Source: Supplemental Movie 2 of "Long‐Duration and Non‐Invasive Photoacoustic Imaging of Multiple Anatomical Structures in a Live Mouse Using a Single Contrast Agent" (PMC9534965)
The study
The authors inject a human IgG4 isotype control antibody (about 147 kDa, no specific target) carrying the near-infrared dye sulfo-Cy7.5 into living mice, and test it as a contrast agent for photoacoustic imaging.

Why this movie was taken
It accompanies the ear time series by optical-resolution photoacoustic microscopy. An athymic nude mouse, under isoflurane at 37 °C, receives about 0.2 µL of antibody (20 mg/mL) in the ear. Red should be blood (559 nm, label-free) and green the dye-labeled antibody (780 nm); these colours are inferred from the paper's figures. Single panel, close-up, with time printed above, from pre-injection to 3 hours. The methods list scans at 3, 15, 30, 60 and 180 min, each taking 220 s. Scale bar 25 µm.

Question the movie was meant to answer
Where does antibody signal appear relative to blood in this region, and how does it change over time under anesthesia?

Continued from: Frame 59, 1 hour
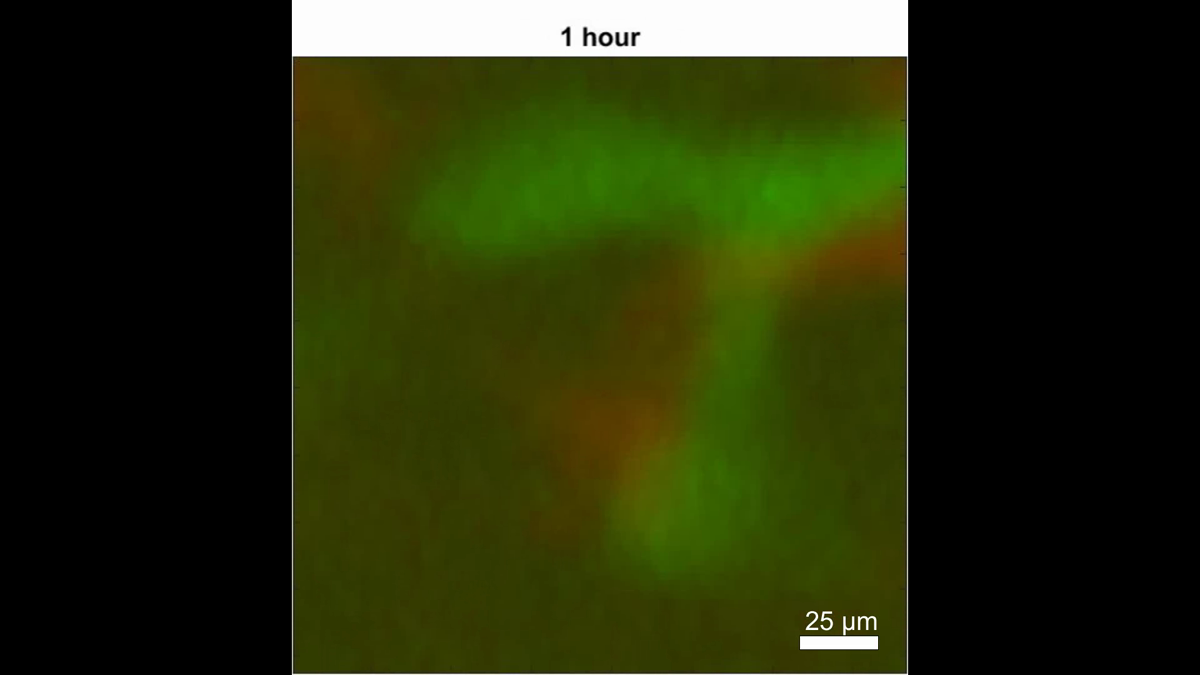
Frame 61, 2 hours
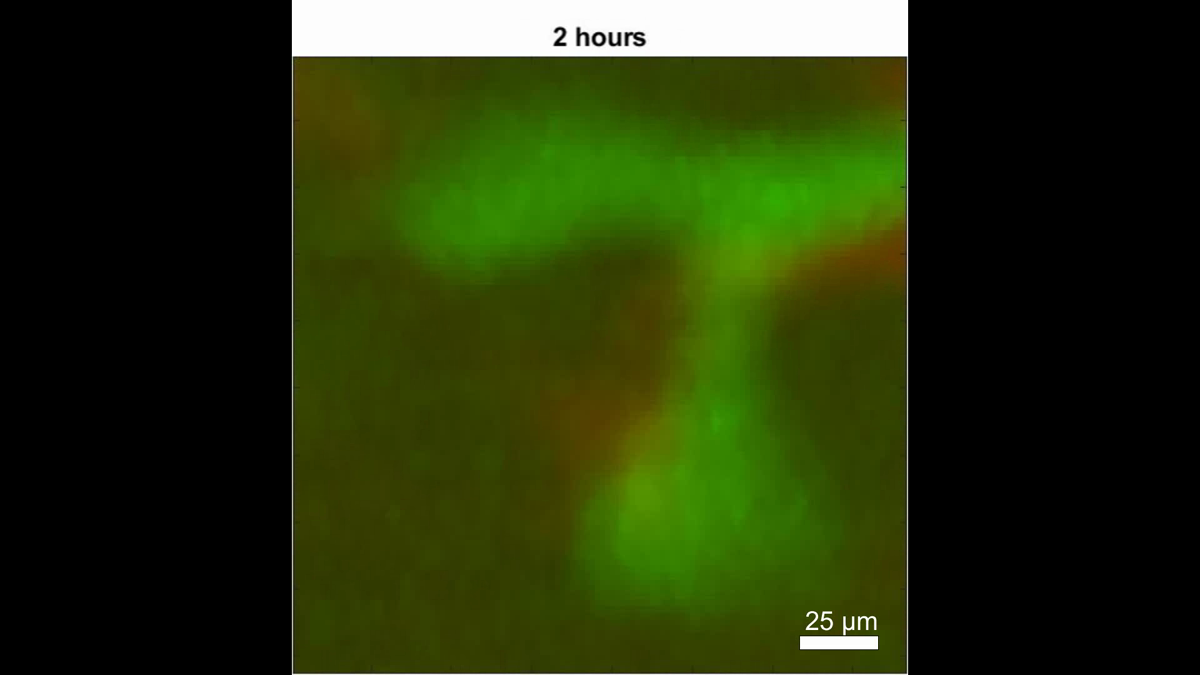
Antibody supply still exceeds removal at 2 hours: the 780 nm signal has strengthened along both arms, by roughly a third to a half in the main arm and more in the second, with no sign of net drainage. A still ear could favour such retention, since muscle movement in awake mice is thought to help lymph take up antibody (PMC10704085), but there is no awake comparison here.

The arms do not change alike. The second arm keeps a neck about 25 µm wide, while the bright part of its blunt end grows from roughly 45 to 70 µm across. Its outer outline changes much less, from about 80 to 95 µm, because the dim fringe present at 1 hour has now filled in. Antibody filling a space whose limits were already faintly visible would fit a flat, distensible lymphatic end. Local leakage into matrix remains possible where the outer margin is soft. The main arm's tip advances slightly, with faint signal now reaching beyond it.

Tissue in the fork between the arms stays near background, so the antibody is still not diffusing freely. The haemoglobin image is unchanged in the patch. Antibody overlying it makes blood look weaker in the merged view, so no loss of blood is shown.

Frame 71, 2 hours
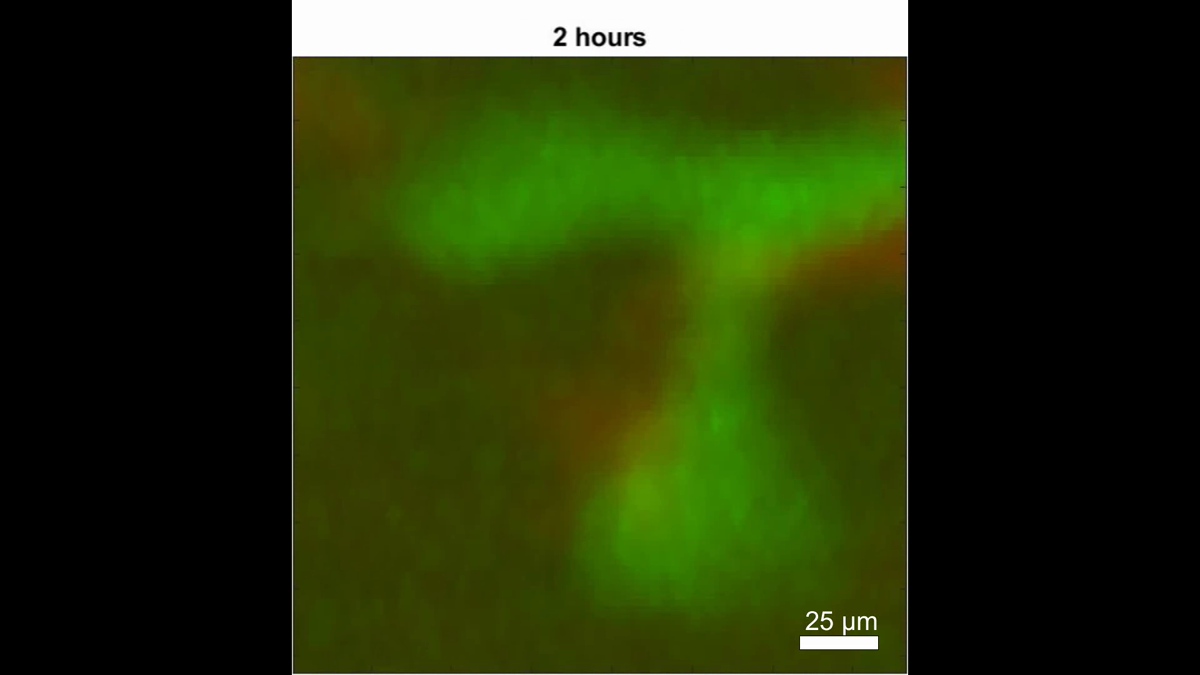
The antibody holds the same two arms with no visible redistribution and the clock still reads 2 hours, so this is most likely one scan held on screen. It says nothing about whether supply and drainage have come into balance.

The margins bear on the leakage question I raised. At the widened end of the second arm, the 780 nm signal falls off over about 15 µm on the side facing the blood-rich patch but over 30-40 µm on the opposite side. The main arm has a fairly crisp edge along the fork. Antibody leaking evenly through the wall would soften all sides, so this asymmetry fits a flat lymphatic that tilts out of focus or thins toward one edge. The soft side has also steepened slightly since 1 hour instead of spreading, which counts mildly against leakage there. Leakage on one side into looser matrix remains possible.

If the antibody is still enclosed, the 3-hour scan should keep these outlines even if the signal changes. If it is leaking, the soft sides should spread further.

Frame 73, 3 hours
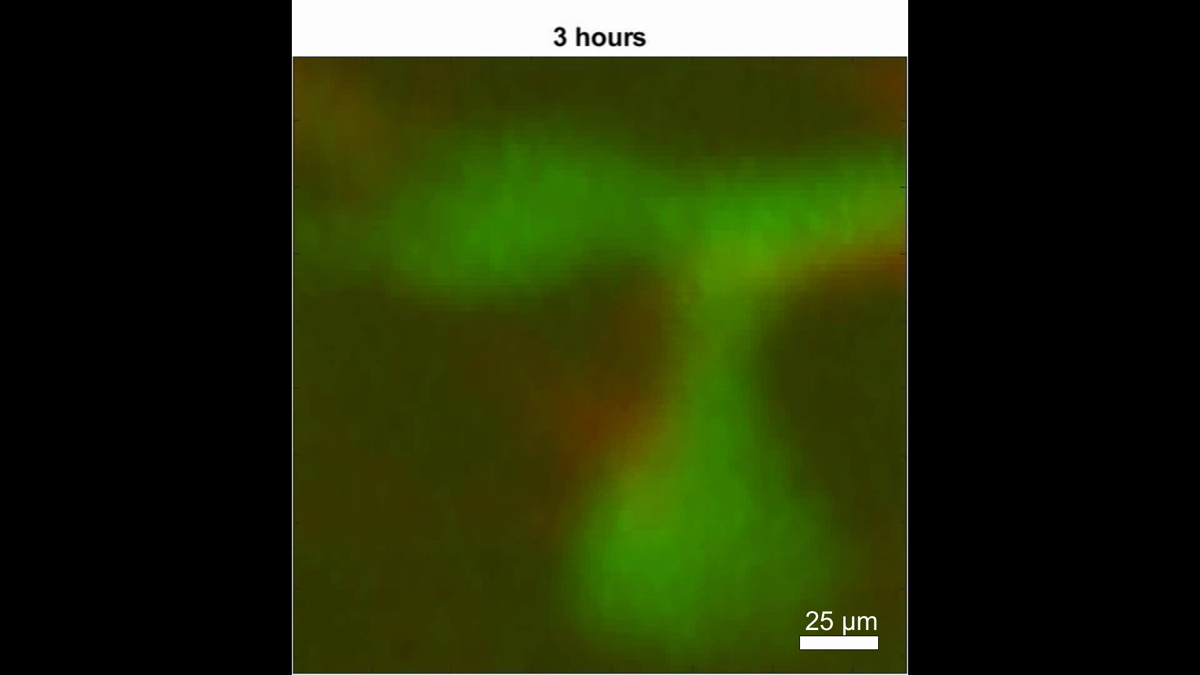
The antibody stops accumulating overall between 2 and 3 hours: the 780 nm signal weakens by roughly 5-20% along the main arm, but holds in the second arm's blunt end. In the wide-field movie the deposit and trunk also dim, so supply is probably dwindling and removal has about caught up here, although focus or dye loss could also cause so small a drop.

Antibody still advances at the margin, where faint signal past the main arm's tip strengthens and now runs to the field's edge. Both arms keep their outlines and the fork stays clear. The antibody pattern moves about 8-9 µm, and the trunk and round landmarks across the wider ear move with it, so that displacement is tissue drift, not spread. The haemoglobin image does not move with them, which fits one blood image being reused. The blunt end widens at most slightly after this shift and the surrounding signal does not rise, which weakens the leakage explanation and favours antibody held inside initial lymphatics, still unconfirmed without a marker.

Over three hours the antibody has kept a branching route of its own, unlike the bent blood vessel. Substantial antibody remains, consistent with slow lymph clearance under isoflurane, but this movie cannot isolate the anesthetic's effect.

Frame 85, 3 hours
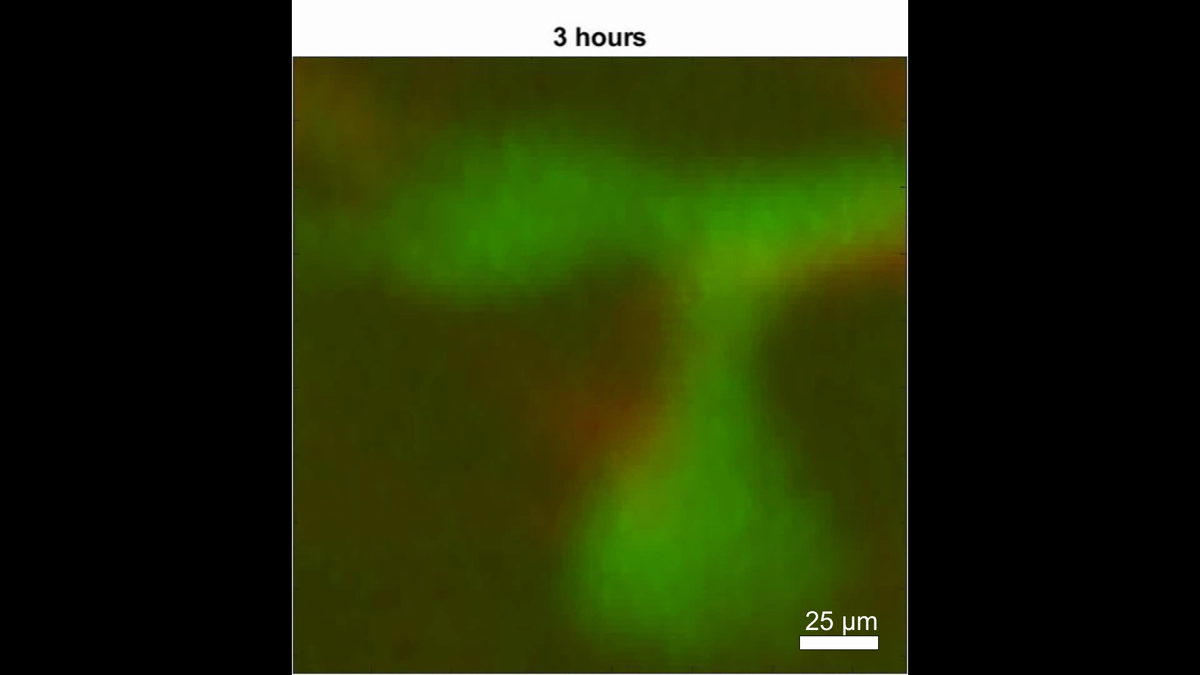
The antibody shows no further movement: both arms, the junction and the blood vessel are unchanged and the clock still reads 3 hours, so this is most likely the final scan held on screen. It cannot show whether the slight drop since 2 hours continues, and one small drop is thin evidence for the drainage I proposed.

Faint 780 nm signal continues past the main arm's rounded tip to the field's edge, so that tip may be a channel thinning or leaving focus instead of a true blind end. The wide-field movie at this time shows thin extensions there. The second arm's end still closes inside the field and remains the better candidate for a blind-ended initial lymphatic.

Antibody and haemoglobin signals now blend along the side-by-side stretch as well as at the crossing, but this does not show new contact. The tissue has drifted by about 25 µm from its position at 3 min against a haemoglobin image that never moves, enough to slide the band onto the vessel. What separates the two compartments is their layout: the antibody's route forks, ends bluntly and joins a large channel without blood, and the vessel does none of these.

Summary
Mouse ear dermis combines blood microvessels, hindering matrix and draining lymphatics, so an injected IgG with no target should leave mainly by lymph. Before injection, haemoglobin marks a bent microvessel joining a blood-rich patch, and the 780 nm channel shows only background. At 3 min that background rises evenly, most likely a baseline shift, while the companion wide-field movie shows a blood-free trunk full of antibody just outside this field. By 15 min antibody occupies a side branch of that trunk, about 30 µm from the blood vessel, and by 30 min the branch strengthens while a second path appears in two pieces. By 1 hour two arms are clear. At 2 hours they are stronger, and the second arm's blunt end has filled out. At 3 hours the main arm weakens slightly, the second arm's end holds, and faint signal extends past the main tip. The 8-9 µm displacement in the last hour is tissue drift shared by landmarks across the ear. Branching outlines, clear tissue between the arms and continuity with the trunk suggest initial lymphatics, but no marker confirms this.

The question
The movie answers partly. Antibody appears in a branching route distinct in shape from the blood vessel. At 15 min, when drift is still small, it lies clearly beside the vessel. Later overlap cannot be trusted: the haemoglobin image is identical at all times and probably one scan reused, while the tissue drifts by about 25 µm. For the same reason nothing here reports vessel width, blood content or oxygenation under anesthesia. Related work reports that ear blood oxygenation falls about 2 hours after this antibody under isoflurane (PMC10704085), a change this display could not show. Antibody signal rises from 15 min to 2 hours, then roughly levels off by 3 hours, with no clear washout. Retention under isoflurane is visible, but its cause is not: there is one animal, no awake comparison, no lymphatic marker, and the view ends at 3 hours.

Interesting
1. The trunk is full at 3 min, yet its side branch fills between 15 min and 2 hours and its blunt ends last, with little antibody in the surrounding matrix. Antibody may backfill from the loaded trunk by pressure or by diffusion in still lymph; local uptake is less likely. The order is fairly certain, the cause uncertain. Faster scans at a lower injected volume, with a LYVE-1 label, would test it.

2. The bright part of the second arm's end grows from about 45 to 70 µm between 1 and 2 hours while its neck stays near 25 µm. A dim outline of about 80 µm was already present at 1 hour, and the soft margin does not spread afterwards. I have moderate confidence that a flat lymphatic end is filling, and less in local leakage. Depth-resolved imaging with labelled lymphatic endothelium would separate them, and inert tracers of different sizes would probe leakage.

3. Antibody still creeps past the main arm's tip at 3 hours as the deposit and trunk dim. Redistribution into finer branches may continue after supply falls, though drift or focus could bring an existing branch into view. Confidence is low. Longer imaging with a fresh blood scan at every time point, compared in awake and anesthetized mice, would test it.

